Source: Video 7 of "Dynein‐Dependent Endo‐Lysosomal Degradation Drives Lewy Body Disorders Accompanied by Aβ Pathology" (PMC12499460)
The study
The authors expose cultured primary mouse hippocampal neurons to adult hippocampal brain slices, or to medium from them, taken from 9-month-old wild-type or 5xFAD (Alzheimer's model, with Aβ plaques) mice. They ask how this environment affects the handling of α-synuclein preformed fibrils (PFFs) taken up by neurons.

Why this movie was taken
It is the wild-type condition of the live-imaging series in microfluidic chambers, where neurites grow along grooves. Neurons were in wild-type slice-conditioned medium mixed 1:1 with fresh medium. Sonicated human α-synuclein PFFs labelled with pHrodo red were added to the axonal chamber. The dye (red) is dim at neutral pH outside cells and visible in acidic organelles after uptake. There is one panel and one colour, with a horizontal band of red puncta across the field. The movie has 30 frames of 448 by 87 pixels; the frame interval, scale and which side faces the cell bodies are not given.

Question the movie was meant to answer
Do the labelled fibril puncta move in these neurons, and if so which ones, how far and in which direction?

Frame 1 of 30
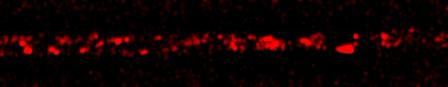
The neurites in this microgroove have taken up α-synuclein fibrils and hold them in acidic organelles. pHrodo, dim at neutral pH, marks fibrils that have probably reached late endosomes and lysosomes, and its puncta fill a narrow strip while the space on either side shows only faint speckle. The groove probably holds several neurites side by side, since puncta lie at different depths across the strip, but no membrane marker separates them.

In axons generally, fibrils enter by endocytosis, the V-ATPase acidifies the endosome, and dynein carries maturing endolysosomes along microtubules toward the soma, where degradation is strongest; kinesins move some organelles outward, and many stay parked. Wild-type slice-conditioned medium bathes these cells, so the movie supplies the reference for how fibril cargo is handled without the 5xFAD environment.

At this moment the cargo is unevenly distributed: small single puncta sit between larger bright clusters, one of them a compact elongated body. The clusters could be crowded lysosomes, for instance in varicosities, or single swollen organelles, which this resolution cannot separate. One frame cannot show which are moving, and because the soma side is unknown, any later motion can be called one way or the other, but not retrograde or anterograde.

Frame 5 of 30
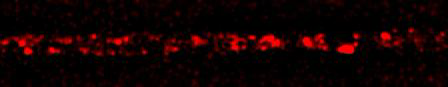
The neurites are holding most of their fibril cargo in place. The compact elongated body, the two small puncta beside it and the main bright clusters keep their positions through all five frames, so these acidic organelles are probably tethered, crowded into varicosities, or pulled by dynein and kinesin without net progress.

Within the largest cluster, the nearly continuous pHrodo signal separates into upper and lower parts around a dim centre by the third frame, and the gap persists. This favours several organelles jostling locally over one solid mass, although a large vesicle with fibrils near its membrane, or a slight focus change, could look similar. The neighbouring patch, on the side away from the elongated body, keeps a bright core from the first frame while the dimmer signal around it is redrawn each time, as expected if a few parked organelles sit among fainter ones.

The fainter puncta between clusters come and go from frame to frame. Some may be moving carriers, but none can be followed as a directed run, and their flicker cannot be read as acidification or degradation.

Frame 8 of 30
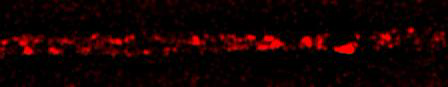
The neurites still hold most fibril cargo in place, but the organelles inside the clusters are rearranging. In the largest cluster, the pHrodo signal shifts across the neurite bundle: the upper arc shortens to a compact spot, while the small lower punctum becomes two and then a continuous bar over frames 6 to 8. Because the two parts change separately, this strengthens the case for several acidic organelles over one solid mass. Short motor-driven steps or jostling in a crowded varicosity could produce it, as could organelles moving in and out of focus.

The neighbouring patch loses its bright core in frame 8 and becomes a diffuse stretch, so its organelles have spread apart, left focus or simply given a weaker signal in that frame. The elongated body keeps its place while its tapered end extends, shortens and extends again, too variable to call a run. The paired puncta toward the far end of the bundle also stay fixed, and no organelle makes a traceable directed journey along the groove.

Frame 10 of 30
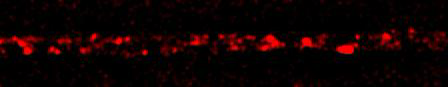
The neurites still keep their fibril-loaded organelles parked, and part of the flicker between clusters now looks like stationary cargo. A small punctum along one edge of the bundle nearly vanishes in frame 9 and returns at the same spot in frame 10, and another beyond the elongated body dims and partly recovers in place. For the edge punctum, the LysoTracker movie of this same groove keeps an acidic organelle bright at that spot in all three frames, so it neither left nor lost its acidity; weak or noisy pHrodo signal explains the dip. This weakens my suggestion that the fainter puncta include moving carriers.

Between the largest cluster and the elongated body lie two patches. The one nearer the elongated body breaks into smaller spots and then a faint haze, while its rounder partner holds. Its organelles may have dispersed or left focus, but no departing punctum is traceable. The small puncta at the elongated body's other end both remain in frame 10. In the largest cluster, the upper part enlarges as the lower bar shortens, while the neighbouring stretch brightens only briefly: local rearrangement without net transport.

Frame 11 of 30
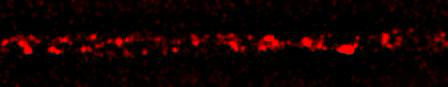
The neurites are still reshuffling fibril-loaded organelles locally without carrying them along the groove. In the stretch beside the largest cluster, separate patches of pHrodo signal now join into a bright oblique streak across the bundle. Acidic organelles there may have drawn together by short motor-driven steps, or come into the same focal plane. This stretch has gathered and loosened before, so one frame cannot establish fusion or lasting clustering. The largest cluster shows a dim gap again between its upper and lower parts, consistent with several organelles shifting against one another.

The elongated body holds its place, a fixed reference that makes drift of the whole field unlikely. The edge punctum that returned in frame 10 dims again, while one further along the bundle brightens. That second punctum was already faintly present, so the pair should not be read as one carrier hopping between sites; flicker of parked cargo remains the better explanation.

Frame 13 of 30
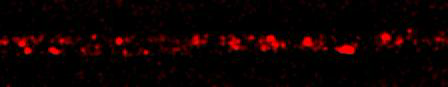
The neurites continue to hold their fibril-loaded organelles in place, and two neighbours that had blurred together are distinct again. Near one end of the visible groove, an oblique mass separates over frames 12 and 13 into two compact pHrodo puncta. The same two were already distinct in early frames, merged in outline around frames 9 to 11, and their cores barely moved, so this is a standing pair of acidic organelles and not one organelle dividing. Fainter cargo between them may have shifted or left focus.

The streak beside the largest cluster breaks back into a clump, so its gathering was again temporary. Beyond the elongated body, which stays fixed, an upright patch rounds up beside a smaller spot, another local rearrangement. The punctum that brightened in frame 11 fades into haze, while an edge punctum nearer the separated pair stays bright in place. These changes fit flickering parked cargo, with no traceable run along the groove.

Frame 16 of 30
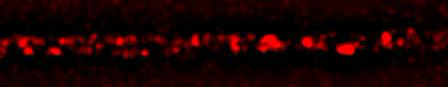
The neurites still keep most fibril cargo parked: the elongated body, the separated pair and the main clusters hold their places through frame 16. One small carrier may be leaving. The outer of the two puncta beside the elongated body, fixed at first and very dim by frame 13, appears in frames 15 and 16 nearly one of its own widths further from that body, with nothing left at its old site. A motor-driven step would do this, but so would one organelle fading while a neighbour comes into view.

In the largest cluster, the pHrodo signal closes into a ring around a dim centre in frames 14 and 15. One swollen endolysosome with fibrils near its membrane could look like this, but the LysoTracker movie of the same groove shows separate lobes there in frame 15, so a huddle of several acidic organelles remains more likely. The centre fills at frame 16 as puncta broaden and haze rises across the whole field. LysoTracker stays sharp in that frame and keeps its dim centre, so this is a fault of the pHrodo image, not fusion or a burst of acidification.

An edge punctum between this cluster and the neighbouring stretch dims, recovers and dims in place, and another toward the separated pair fades in frame 15 and returns at the same spot, as stationary, flickering cargo would.

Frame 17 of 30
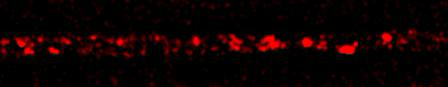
The neurites have not moved their main fibril cargo: the elongated body, the separated pair and the larger clusters sit where they did before the field blurred. In frame 17 the background haze falls and puncta sharpen across the whole field together, which supports reading frame 16 as blur; acidic organelles in separate places would be unlikely to lose and regain signal in step. The largest cluster again shows uneven lobes with dim gaps, so the filled centre was not lasting fusion, and several crowded endolysosomes remain the better fit.

Midway along the groove, a solitary pHrodo punctum narrows but keeps its place, probably a parked organelle. A faint patch beside it fades while a small spot appears nearer the opposite edge of the bundle. One organelle could have stepped sideways, but two flickering organelles fit equally well. A compact edge punctum toward the separated pair also dims, with no traceable departure along the groove.

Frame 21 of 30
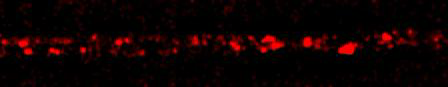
The neurites still hold their main fibril cargo in place, but one small punctum has now relocated. The outer punctum that began to shift away from the elongated body shows as a compact spot further out in frames 18 and 19 and stays at that new site, fainter, to frame 21, about two of its own widths from where it began. Its old site is empty and the elongated body has not moved, so this fits an acidic organelle carried a short way along the groove and then paused. It is too dim in frames 13, 14 and 17 for an unbroken track, so replacement by a neighbour remains possible.

Between the separated pair and the middle of the groove, haze along one edge of the bundle resolves into small spots in frame 18, dims, returns as a double spot, then appears as one compact punctum at frame 21; convergence or flickering parked cargo would fit equally. Further toward the middle, another edge punctum has slipped about half its width back toward the pair, and LysoTracker in the same groove shows the same slip.

The solitary midway punctum loosens in frame 19 and brightens again at its site, as a parked organelle would. The largest cluster passes from lobes to a hooked arc and back, local rearrangement. The small spot at the elongated body's tapered end blends into it at frame 21; they may have touched or overlapped, but fusion cannot be claimed.

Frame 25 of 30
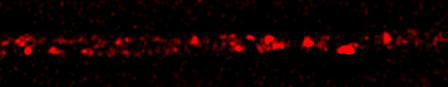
One neurite now carries a fibril-loaded organelle along the groove, the clearest directed run so far. A small pHrodo punctum on the edge of the bundle, between the separated pair and the solitary midway punctum, advances toward the midway one over frames 21 to 24, by about one and a half of its own widths. LysoTracker in the same groove shows an acidic organelle making the same advance, so this is one moving endolysosome and not flicker between two sites. Nearby cargo stays put, which rules out field drift and fits motor-driven transport. Dynein or a kinesin could be pulling it; without the soma side, neither can be chosen.

Its pHrodo signal almost vanishes at frame 25, but LysoTracker keeps it bright at the point it reached. The organelle has therefore paused there, still acidic, and the lost signal is weak pHrodo imaging, not departure.

The rest of the main cargo remains parked. Another edge punctum nearer the separated pair dims and returns at its site. The spot at the elongated body's tapered end separates clearly again in frame 23, so their earlier blending was contact or overlap, not lasting fusion.

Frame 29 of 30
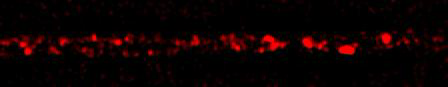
The neurites add no further clear run, and the organelle that advanced has stopped. Its pHrodo punctum, faint at frame 26, is compact again by frame 27 and holds its place through frame 29 at the point it had reached, on the bundle edge between the separated pair and the solitary midway punctum. LysoTracker in the same groove shows it there in every frame, so this is the same acidic organelle parked at a new site: a short move between long pauses. Endolysosomes that switch between dynein and kinesin, or between motors and tethers, would behave this way, but the motors are not labelled.

Nearer the separated pair, two edge puncta fade to haze while another across the bundle brightens in place, with no departures. The separated pair touches and partly resolves again, and the largest cluster's lobes keep shifting. Brief contacts between crowded endolysosomes, or overlap in projection, could explain both. The elongated body remains fixed, so in these wild-type conditions most of the visible acidic cargo shows local rearrangement without sustained net transport, at least over this unspecified time span.

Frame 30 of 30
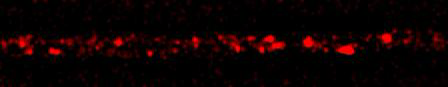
The neurites end the movie with their main fibril cargo parked, while weaker signal changes locally. Near the separated pair, a faint two-lobed patch brightens into a compact bar at almost the same site. Two acidic organelles may have drawn together or come into focus. Further acidification would also brighten pHrodo, but one frame cannot show that it lasts. One member of the pair stretches across the bundle as its partner dims, with no departure.

The edge organelle that advanced toward midway stays bright and compact at the site where it stopped, in both pHrodo and the companion LysoTracker movie. It has neither returned nor gone on. The solitary midway punctum also holds its place, and the elongated body tapers again but stays anchored.

Overall, these wild-type-conditioned neurites show mostly stationary, locally jostling endolysosomal cargo. One small organelle made a clear short run, and a second probably did, both by one and a half to two puncta widths and both away from the separated pair's end of the groove. Faster carriers could be missed between frames, and retrograde or anterograde direction remains unassignable.

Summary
Neurons generally take up fibrils by endocytosis, acidify the endosomes with V-ATPase and move endolysosomes along microtubules with dynein and kinesins (PMC8932522). Here pHrodo marks fibrils in organelles already acidic at frame 1, so uptake itself is not seen. The paper's LysoTracker movie shows the same groove in the same frames, so many of these puncta can be checked as acidic organelles.

Through frame 30, the neurites hold most bright cargo in place: the elongated body, the separated pair, the solitary midway punctum and the main clusters keep their sites. The largest cluster's lobes rearrange, including a ring in frames 14–15; LysoTracker lobes there favour crowded endolysosomes over one swollen organelle. Faint puncta vanish and return at the same site, and where LysoTracker is strong the organelle is still there. The haze at frame 16 affects only the pHrodo image.

Two small puncta relocate. One beside the elongated body shifts away from it by about two of its widths between frames 13 and 18. An edge punctum advances about one and a half widths in frames 21–24, then stays at its new site to frame 30.

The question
Yes, some puncta move, but few and not far. Most bright cargo shows no net movement, while the whole field drifts by less than one pixel. The edge punctum is a clear run: LysoTracker follows the same acidic organelle throughout, first wandering by up to half a width, then advancing toward the midway punctum over three frame steps, then parking. The punctum leaving the elongated body is probable, since its track has gaps and LysoTracker is too weak there to confirm it. A third spot, beyond the elongated body, may shift by about one width around frames 16–18, but it smears too much to be sure. All go the same way along the groove, away from the separated pair's end; whether that is retrograde or anterograde, and how many micrometres or what speed, cannot be given. In other cultures, moving α-synuclein fibril puncta travelled at about 1.1 µm/s, mostly toward the soma, while others became stationary along neurites (PMC12009960); such fast carriers could be missed here between frames. The companion 5xFAD groove also shows mostly parked cargo, but one groove per condition cannot show an effect of the environment.

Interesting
First, the edge organelle makes one short run between long pauses. It may switch between tethering and motor pulling. Confidence is high for the run and pause, low for the mechanism. Faster imaging with the soma side marked, and with dynein or kinesin inhibited, could test this.

Second, the elongated body stays anchored while its tip changes and a small neighbour touches and separates (frames 21–23). It could be a swollen lysosome exchanging cargo by brief contacts. Confidence is high for anchoring, low for exchange. Correlative electron microscopy and a photoactivatable lysosomal marker would help.

Third, LysoTracker is strong toward the separated pair's end and weak around and beyond the elongated body, although pHrodo cargo stays bright there. Organelles may be less acidic toward that end, or the dyes may load or be displayed differently. Confidence is high for the gradient, low for a pH cause. Fibrils carrying pHrodo plus a pH-insensitive dye, with bafilomycin as a control, would separate these.

